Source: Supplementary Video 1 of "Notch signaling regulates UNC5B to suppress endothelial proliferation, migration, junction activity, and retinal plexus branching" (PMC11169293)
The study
The authors look for genes controlled by Notch signalling in endothelial cells and test what one of them, UNC5B, does in cultured human endothelial cells and in the mouse retina, including at cell-cell junctions.

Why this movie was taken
It follows VE-cadherin, an adherens junction protein, in living human umbilical vein endothelial cells (HUVECs) expressing full-length VE-cadherin fused to photoconvertible Dendra2. A 405 nm laser converts Dendra2 from green to red inside the white circle. Top row: control shRNA (shCNT). Bottom row: shRNA against UNC5B (shUNC5B). Left: 488 nm, unconverted VE-cadherin-Dendra2 (green). Middle: 543 nm, converted VE-cadherin-Dendra2 (red). Right: merge. Confocal imaging, both channels taken together about every 15 s; 40 frames. The printed clock gives time from photoconversion, 00m00s to about 09m44s. Scale bar 3 µm.

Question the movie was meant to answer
How do the converted and unconverted pools of VE-cadherin at the junction behave over the minutes after photoconversion, and does this differ between control and UNC5B-knockdown cells?

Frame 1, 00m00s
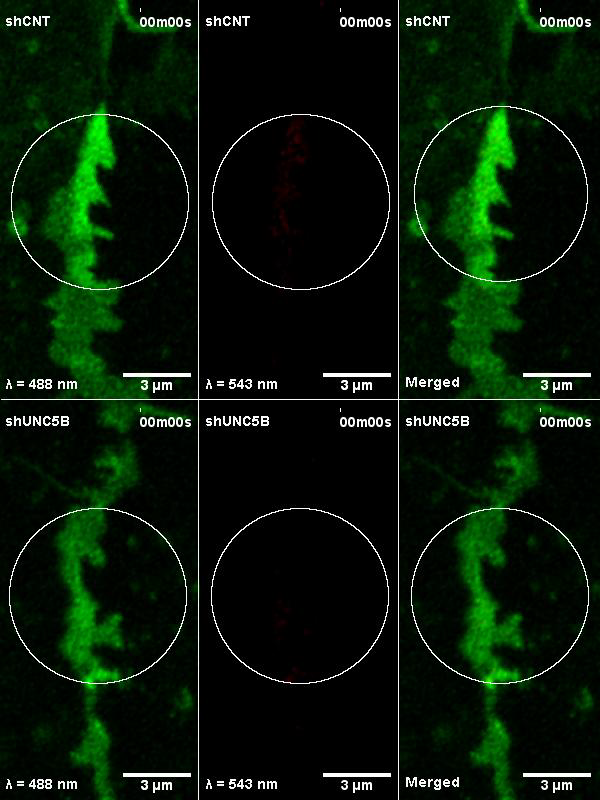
Two neighbouring endothelial cells hold together here through VE-cadherin, whose extracellular domains bind their counterparts on the opposing cell while catenins link their tails to actin. A junction like this is known from other work to be in constant flux: cadherin diffuses and flows along the membrane, is endocytosed, and is replaced by recycled or newly made protein. Photoconversion will mark the molecules present in one stretch of junction at one moment. Loss of the converted pool will then report departure by lateral movement or internalisation (or bleaching), while recovery of the unconverted pool will report arrival of other molecules. Comparing the rows asks whether UNC5B influences that exchange.

At this moment nearly all the VE-cadherin-Dendra2 is still unconverted: it fills the junction inside both circles, with only traces of converted signal, so this frame looks like the baseline before the pulse has taken effect. Both junctions are irregular, with broad plaques and short projections about a micrometre long, which suggests active remodelling or actomyosin pull rather than a straight, settled contact. The control segment is brighter and tapers to a point; the knockdown segment has a thin neck just below the circle. With one junction each, and fusion expression varying between cells, these differences cannot yet be assigned to UNC5B.

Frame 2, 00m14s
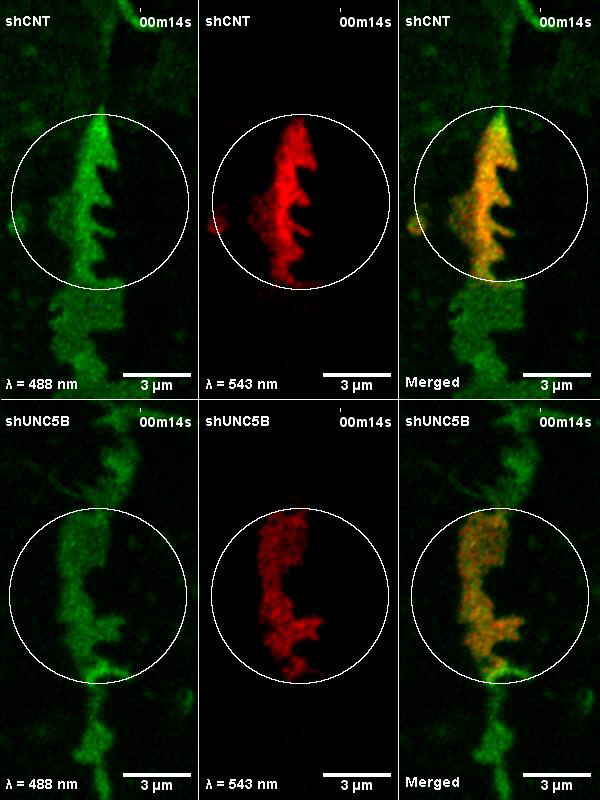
The 405 nm pulse has now marked a cohort of VE-cadherin in each junction. Light breaks the Dendra2 backbone beside its chromophore irreversibly, so these molecules stay distinguishable wherever they go. Converted signal fills the plaques and projections within the circles, while the unconverted signal there dims but persists: conversion was partial, and later recovery must be judged from this remaining level. The knockdown's weaker converted signal fits its smaller starting pool and says nothing yet about turnover.

In both junctions the converted pool ends sharply near the circle's edge, with only faint signal just beyond it in the control, so most VE-cadherin has not spread far along the contact. Trans-binding and actin linkage probably restrain it. The contacts themselves are still reshaping: the control plaque below the circle loses its jagged edge on one side, and the knockdown's upper plaque broadens. A mostly unconverted strip at the knockdown's lower rim could be newly arrived protein or simply poorly illuminated membrane.

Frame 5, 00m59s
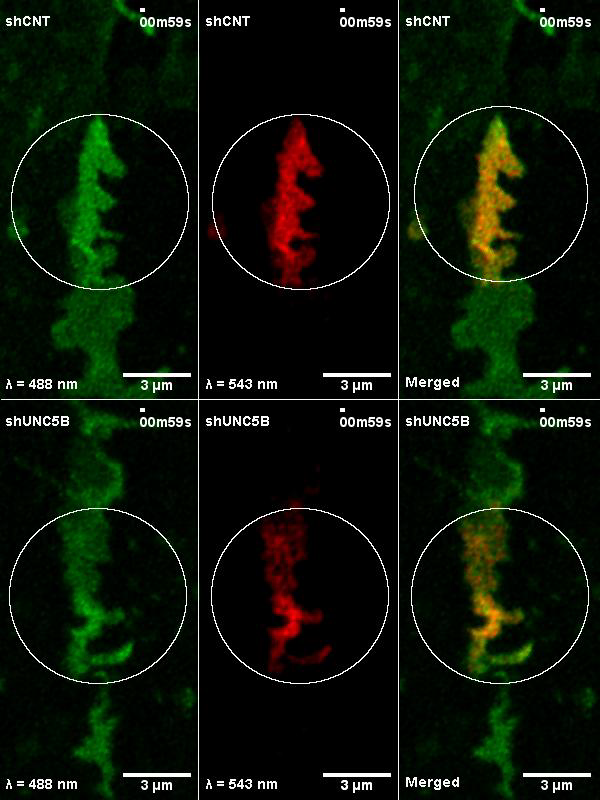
VE-cadherin is mainly being rearranged within each junction, with little spread along it. In the control, the converted cohort keeps its toothed outline and sharp lower boundary while dimming modestly. Its faint side skirt shrinks and a brighter strand appears in the lower plaque, so cadherin is probably being gathered as overlapping membrane retracts. Below the circle, the plaque's remaining jagged side rounds off.

The knockdown junction reshapes more. Converted protein thins into a mesh in the upper plaque but concentrates into strands lower down, where unconverted protein brightens too. This shared pattern favours clustering or membrane folding over selective delivery. The lower strip extends into a curved arm, still rich in unconverted protein but carrying some converted, so moving membrane can mix the pools without endocytosis. Above the circle, a dim sheet with a brighter rim opens, resembling the actin-driven lamellipodia that spread cadherin plaques in other endothelial junctions. Only traces of converted signal appear there. The upper plaque's dimming could reflect dilution, internalisation or bleaching, so faster turnover is not yet shown.

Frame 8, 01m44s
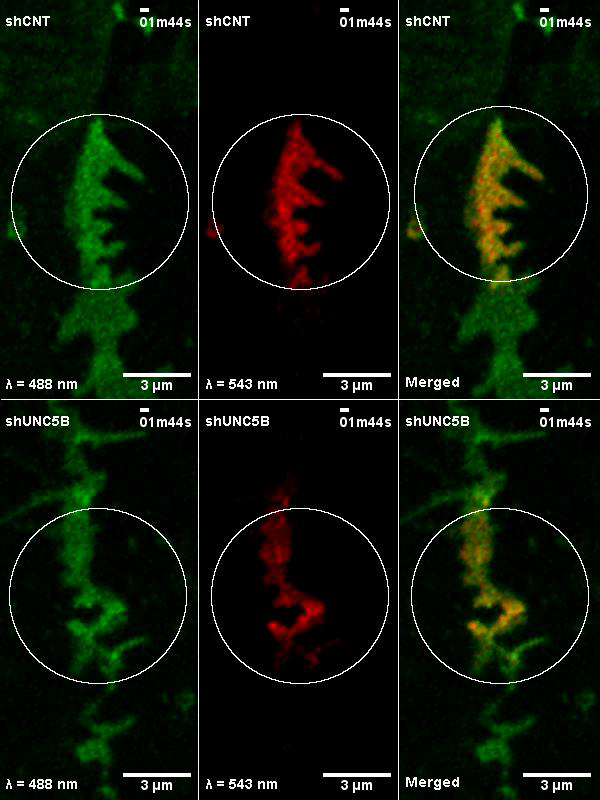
Both junctions now look remodelled by membrane retraction and pulling. In the knockdown, the sheet above the circle widens until about 01m14s, then collapses within 15 s into a narrow, brighter strand with long oblique projections, probably retraction fibres still anchored by adhesions. Inside the circle, the lower strands bend and part into an open loop carrying both VE-cadherin pools, and the lower arm thins and branches.

The upper plaque's converted signal brightens again as the plaque narrows. Bleaching or endocytosis cannot explain that recovery, so the earlier dimming was probably at least partly spreading (or a focus shift). Converted protein also now reaches about 1.4 µm above the circle, as expected if cadherin moves with, or within, the reshaping membrane, but this is only a few percent of the marked cohort.

In the control, the teeth sharpen and the top one extends outward as its base narrows, suggesting pull on anchored points or local protrusion. Both pools follow the teeth, and only traces of converted protein enter the plaque below. The circles now hold about 70% (control) and 58% (knockdown) of their starting converted signal; with focus shifting between frames, faster removal after UNC5B loss remains undemonstrated.

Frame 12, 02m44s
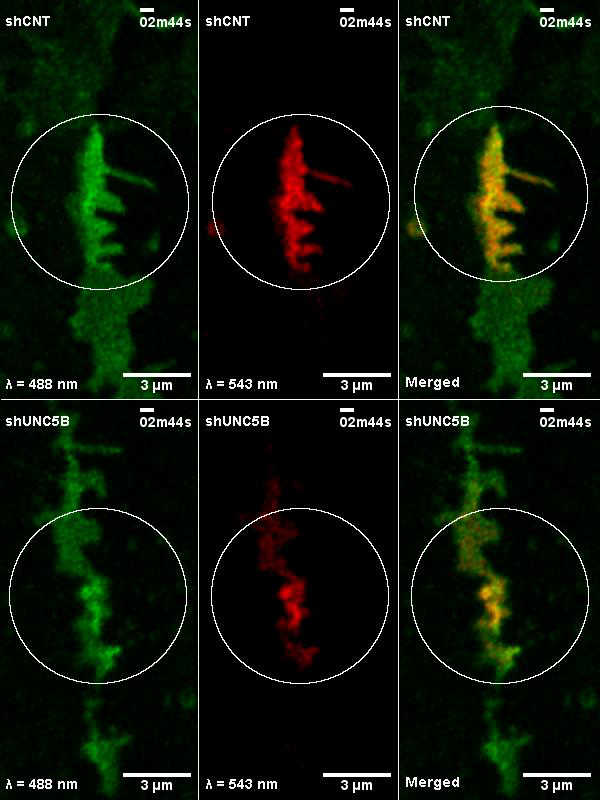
The knockdown junction is pulling its lower strands into one compact contact while its upper plaque exchanges or dilutes its marked cadherin. The open loop's free arm shortens over about 45 s, and by 02m44s both pools sit in a dense, kinked column, consistent with membrane retraction gathering cadherin already there. The oblique fibres just above the circle fade as well, probably by retracting or detaching, whereas a fibre farther up on the opposite side shortens but persists. In the upper plaque, converted signal weakens more than unconverted signal. Spreading alone should dim both pools, so this suggests unconverted protein is mixing in from adjacent membrane or being delivered. Uniform bleaching fits poorly with the still bright column nearby, but noise and unequal starting conversion leave turnover unproven.

In the control, the top tooth narrows at its base into a thin, longer fibre carrying both pools, as if the junction withdrew from an anchored tip. The main plaque narrows but keeps strong converted signal. Below it, a largely unconverted sheet broadens and rounds, probably as membrane spreads, yet almost no converted protein enters: local remodelling need not mix neighbouring pools.

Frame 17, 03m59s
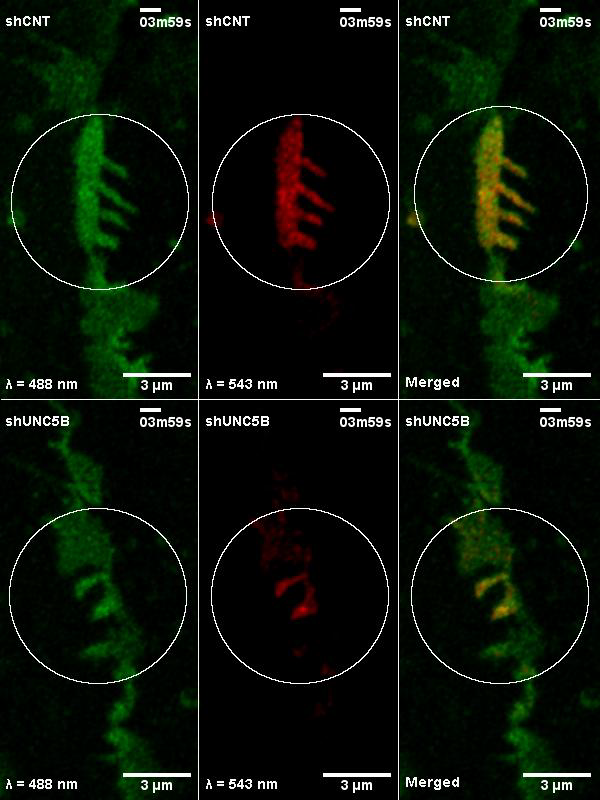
The knockdown junction now loses more of its marked cohort than the control: its converted signal halves, to about a quarter of the starting level, while unconverted VE-cadherin falls only by about a fifth. Its compact column was transient: it opens into a ring by 03m14s, dims, and separates into oblique strands that keep most of the remaining converted protein. The upper plaque retains unconverted signal but only a faint converted mesh, and the lowest strand becomes almost wholly unconverted. That asymmetry strengthens the case for exchange, by inflow from neighbouring membrane or vesicle delivery. Below, a mostly unconverted contact bridges the former thin neck, with converted traces reaching it by 03m59s, so some departure is lateral. Endocytosis is not resolved, and bleaching of a weak starting signal may exaggerate the loss.

In the control, the long fibre shortens over about 45 s while the other teeth lengthen into slanted, parallel fibres and the plaque straightens, suggesting organised tension on the contact. Both pools follow. The control's cohort shrinks too, by more than a quarter over these 75 s, to about half its starting signal. A small converted patch crosses the narrowing lower neck around 03m14s, leaving faint traces in the sheet beyond: the boundary leaks slightly.

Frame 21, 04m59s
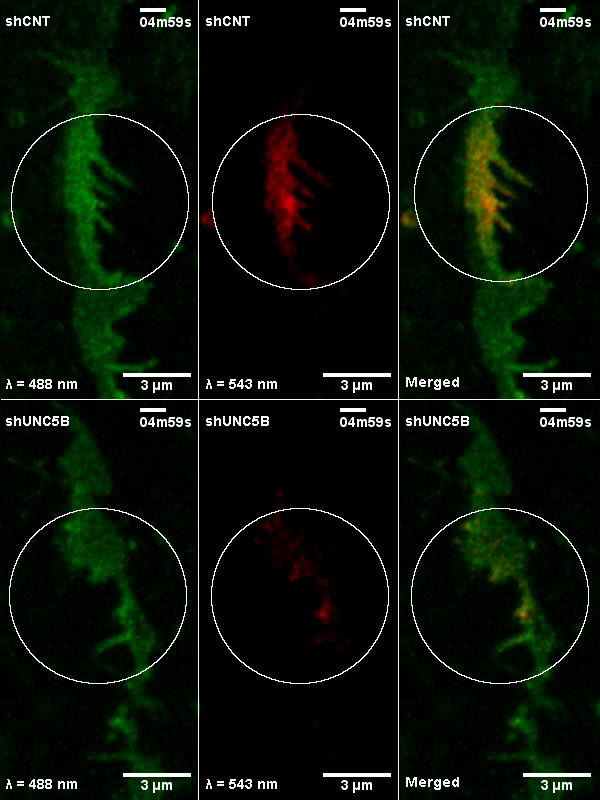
Both junctions go on losing marked VE-cadherin, and the control, already down to about half, now shows where unconverted protein takes over. From about 04m29s a margin poorer in converted protein spreads from the control plaque on the side opposite its fibres, and it is largely unconverted by 04m59s; unconverted protein also thickens the lower neck into a continuous contact. The upper plaque's converted signal thins to a mesh, while a bright converted cluster forms at the lower fibres' bases around 04m44s and then partly disperses. Probably a membrane protrusion adds new overlap, which fresh cadherin occupies by inflow or delivery, while older cadherin stays with the tensed fibres. Faint converted signal above the circle from 04m44s also suggests some lateral escape.

In the knockdown, the oblique strands fold back against the contact by 04m29s, yet their converted signal fades to one small focus. Compaction should have brightened it, so departure, bleaching or a focus shift must contribute. The upper plaque keeps its unconverted protein, and a new sheet spreads above it. The circles retain about 39% (control) and 16% (knockdown) of their starting signal, but the knockdown started dimmer, so the visible gap overstates any difference in rate.

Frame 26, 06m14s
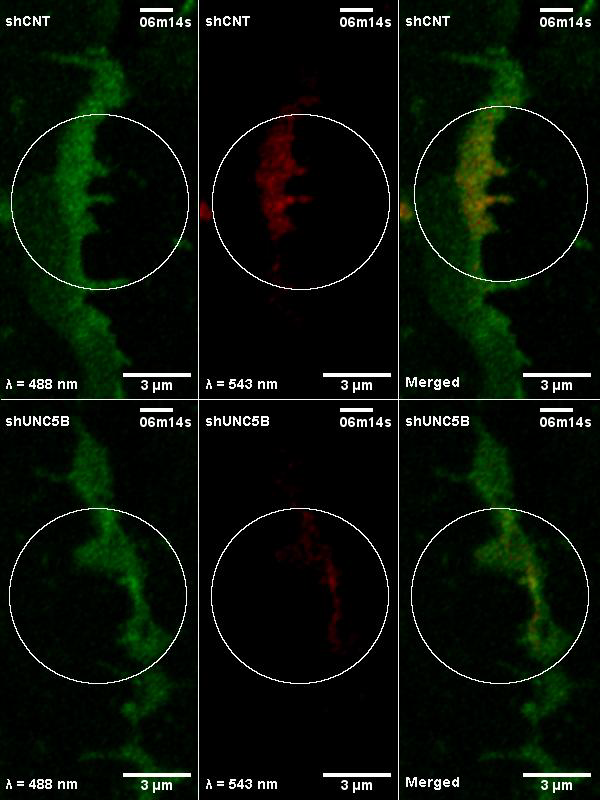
The control junction is extending new overlap on one side while pulling in its fibres on the other, and its marked VE-cadherin stays mostly with the older contact. The lower fibres merge into a broad tooth by 05m29s, which narrows to a single fibre. By 05m59s two nearly parallel fibres remain, and the upper one then shortens. Opposite them, a dim, mostly unconverted sheet spreads past the plaque's lower half, probably a lamellipodium filled from the adjoining unconverted membrane. Converted signal broadens slightly toward this side by 06m14s but barely enters the sheet, suggesting that tethering limits mixing.

In the knockdown, the folded arm retracts by 05m14s and the upper plaque narrows. Its rim briefly brightens in both pools at 05m59s, fitting compaction. The residual converted protein lines up as a thin strand along the contact, flanked by largely unconverted plaque, so a retained, perhaps actin-linked fraction may coexist with replaced cadherin. The strand outlasting the earlier focus argues that redistribution or focus exaggerated the fading near 04m29s. The knockdown's remaining cohort is still visibly smaller.

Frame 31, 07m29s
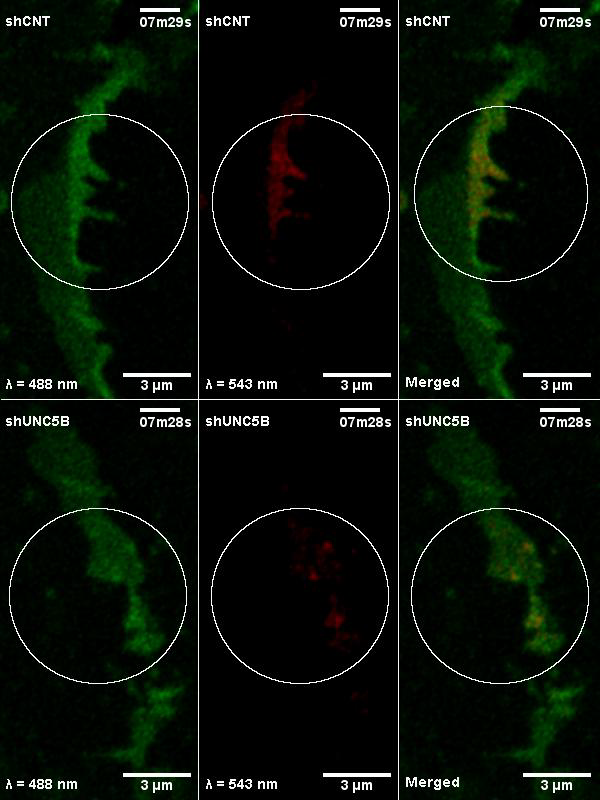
The control junction condenses its older contact while the adjoining membrane keeps spreading. Its plaque narrows to a slim strand by 06m59s, and converted VE-cadherin concentrates there and in the re-forming fibres, then dims by 07m29s. A thin converted tail briefly runs down the contact and a short stretch persists above the circle, so some of the cohort escapes lengthwise. The flanking sheet climbs beside the strand yet stays almost wholly unconverted, strengthening the case that tethering, probably to actin under tension, limits mixing.

In the knockdown, the converted strand breaks up within about a minute, which weakens my suggestion of a stable retained fraction. By 07m28s only scattered puncta remain in a compact, largely unconverted plaque and the cluster below it. They could be cadherin clusters or endosomes, though noise matters at this signal level. Relative to their own starts the two junctions are now close, about 16% left in the control and 12% in the knockdown, so the contrast lies more in how the remnant is arranged than in how much is left. VE-cadherin also falls below detection between the lower cluster and the contact beyond the circle, suggesting a thinned or locally opened junction, while a new sheet broadens above.

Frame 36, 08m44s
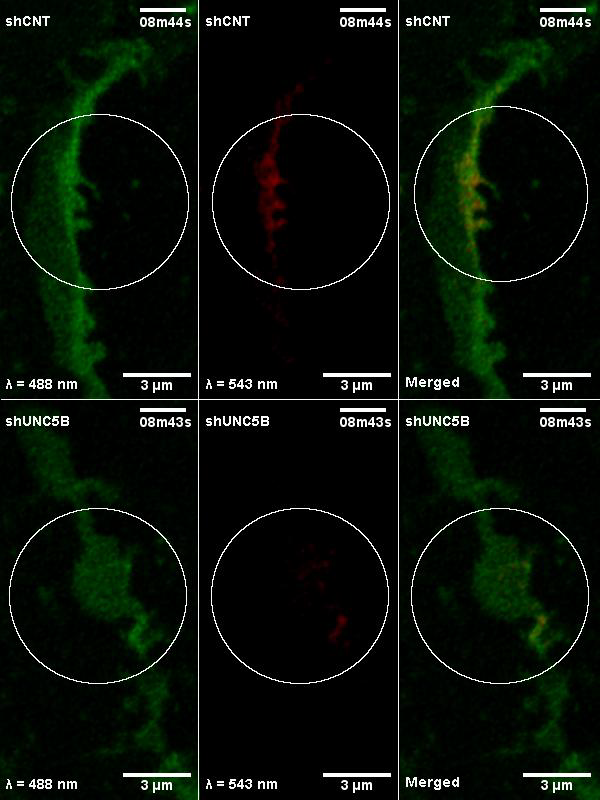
The control junction is drawing its older contact into a narrow line, and its marked VE-cadherin now appears along that line rather than sideways. Three parallel fibres persist until about 08m14s, then shorten into stubs with bright converted tips by 08m29s; by 08m44s the uppermost is a thin, curved fibre beside two lower stubs. Both pools in the circle brighten together at 08m29s, the converted one by about a quarter. No new converted protein can form, so compaction or a focus shift probably explains this. Faint converted tails now extend past the circle both ways, while the broad sheet alongside stays almost wholly unconverted. Flow or diffusion within the linear contact probably carries some of the cohort lengthwise, with tethering limiting entry into new overlap.

In the knockdown, the sheet above narrows from 07m43s and collapses by about 08m13s, and the upper plaque rounds up and spreads while its converted puncta fade to traces. The lower cluster folds through a loop into a kinked strand that holds most of the remaining converted signal. Dilution by spreading and exchange both fit the plaque; endocytosis remains unresolved. The contact beyond the circle dims and spreads, leaving the connection there weak.

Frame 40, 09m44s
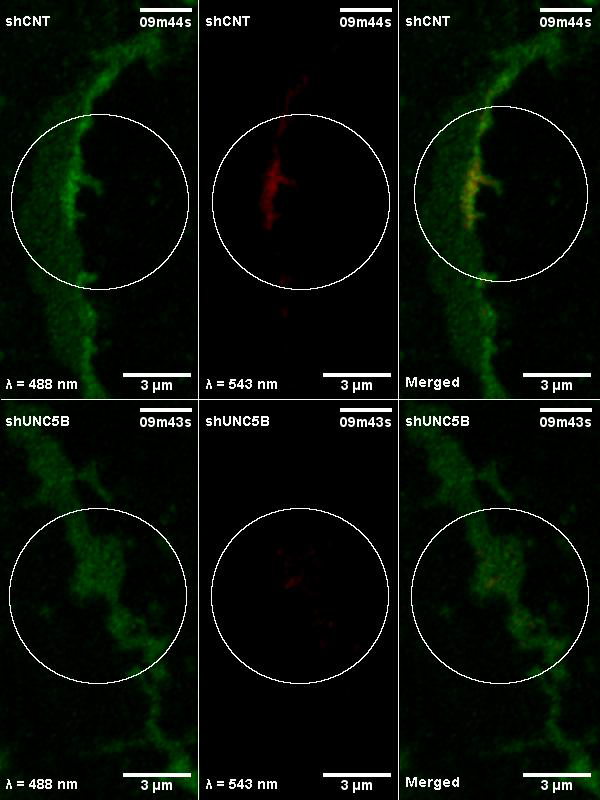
By the end, the control junction still holds a compact marked VE-cadherin segment along its older contact, about 9% of the starting converted signal, while the knockdown junction persists with almost none, about 3%. The control's fibres lengthen again until 09m29s; the lower one then withdraws and converted protein stays compact in the strand beside it. A faint tail still runs up the contact, the lower tail breaks into traces, and the sheet alongside remains almost wholly unconverted. The tails show that some of the cohort escapes lengthwise, but they hold only a percent or two of it, so most of the control's loss must be bleaching, internalisation or spread below detection. What stays is probably held by trans-binding and actin linkage.

In the knockdown, the kinked strand merges into a plaque chain within about 30 s as its converted signal fades, leaving a few puncta. A thin, unconverted contact now rejoins the junction below, so the weak connection was temporary. VE-cadherin there is therefore redistributed or replaced without the junction dissolving.

The contrast fits faster exchange when UNC5B is depleted, but the dimmer start, bleaching, greater remodelling and single junctions prevent a firm rate comparison; endocytosis was never resolved.

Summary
VE-cadherin binds its counterparts on the neighbouring endothelial cell and, from other work, links to actin through catenins while cycling through the membrane. The pulse marked part of the pool by 00m14s, dimming unconverted signal by only about a quarter. By 01m44s both junctions were reshaping and their two VE-cadherin pools largely moved together, so early changes were mainly membrane rearrangement.

The control straightened, and by 03m59s carried parallel, marked fibres with about half the starting converted signal left. A largely unconverted sheet then spread along its opposite side (from about 05m14s), while the marked cohort stayed in the narrowing older contact and leaked faintly lengthwise. A compact marked segment, about 9% of the start, remained at 09m44s.

The knockdown passed through loops, strands and sheets. By 03m59s it kept about a quarter of its converted signal and its upper plaque held mostly unconverted protein; by 07m28s only marked puncta remained, and by 09m43s almost none (about 3%), although unconverted VE-cadherin still joined the cells. A lower break in detectable VE-cadherin at 07m28s had been bridged by about 08m58s. Tethering probably limits mixing in the control, while inflow or delivery probably replaces protein in the knockdown.

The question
Partly. The converted pool declined in both junctions while unconverted VE-cadherin maintained the contact, and the knockdown lost its cohort sooner: half was gone by about 02m30s, against about 04m00s in the control. Retained fractions were 0.69 (control) and 0.58 (knockdown) at 01m44s, 0.48 and 0.23 at 03m59s, 0.16 and 0.12 at 07m29s, 0.09 and 0.03 at the end. The early gap is too large for the knockdown's dimmer start alone to explain; the late one is not, because faint signal is lost to the black level. Unconverted signal never recovered. It halved in both circles from 00m14s, so replacement is inferred from the falling share of marked protein, which faster bleaching of the converted form would also lower. The pattern fits faster VE-cadherin exchange without UNC5B, and UNC5B silencing elsewhere left endothelial VE-cadherin diffuse and reduced (PMC11056028). However, the knockdown remodelled more, bleaching and focus are uncorrected, and only one junction represents each condition. At most about 7% of the knockdown's cohort was seen outside the circle at once, yet the movie cannot separate bleaching, thin lateral spread and endocytosis, or establish a rate.

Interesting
First, the control's marked contact and adjoining sheet barely mix from about 05m29s to 09m44s, even where the fibre side is just as dim but clearly marked until about 09m00s. Actin-anchored and newly spread cadherin may form separate compartments. The separation is clear, the cause a guess; actin imaging, actomyosin inhibition or an α-catenin-uncoupled VE-cadherin would test it.

Second, control fibres stay on one side of the contact and lengthen and shorten repeatedly, while the sheet spreads opposite and the contact shifts about a micrometre toward it (drift not excluded). One cell may pull on the fibres as its neighbour advances. Alternatively the fibres trail: in asymmetrically pulled HUVEC junctions, photoconverted α-catenin moved to the trailing end while new protein joined the front (PMC4947187). I am moderately sure of the polarity, less of the forces; mosaic labelling would identify each cell, and laser cutting or traction microscopy would test tension.

Third, a small body beside the control junction, already present at 00m00s, carries converted protein from 00m14s until it leaves the field near 07m29s. It could be an intracellular VE-cadherin store converted in place at the circle's edge, so it is not evidence of uptake. My confidence in its identity is low; endosome markers, surface-antibody labelling and z-stacks would settle it.

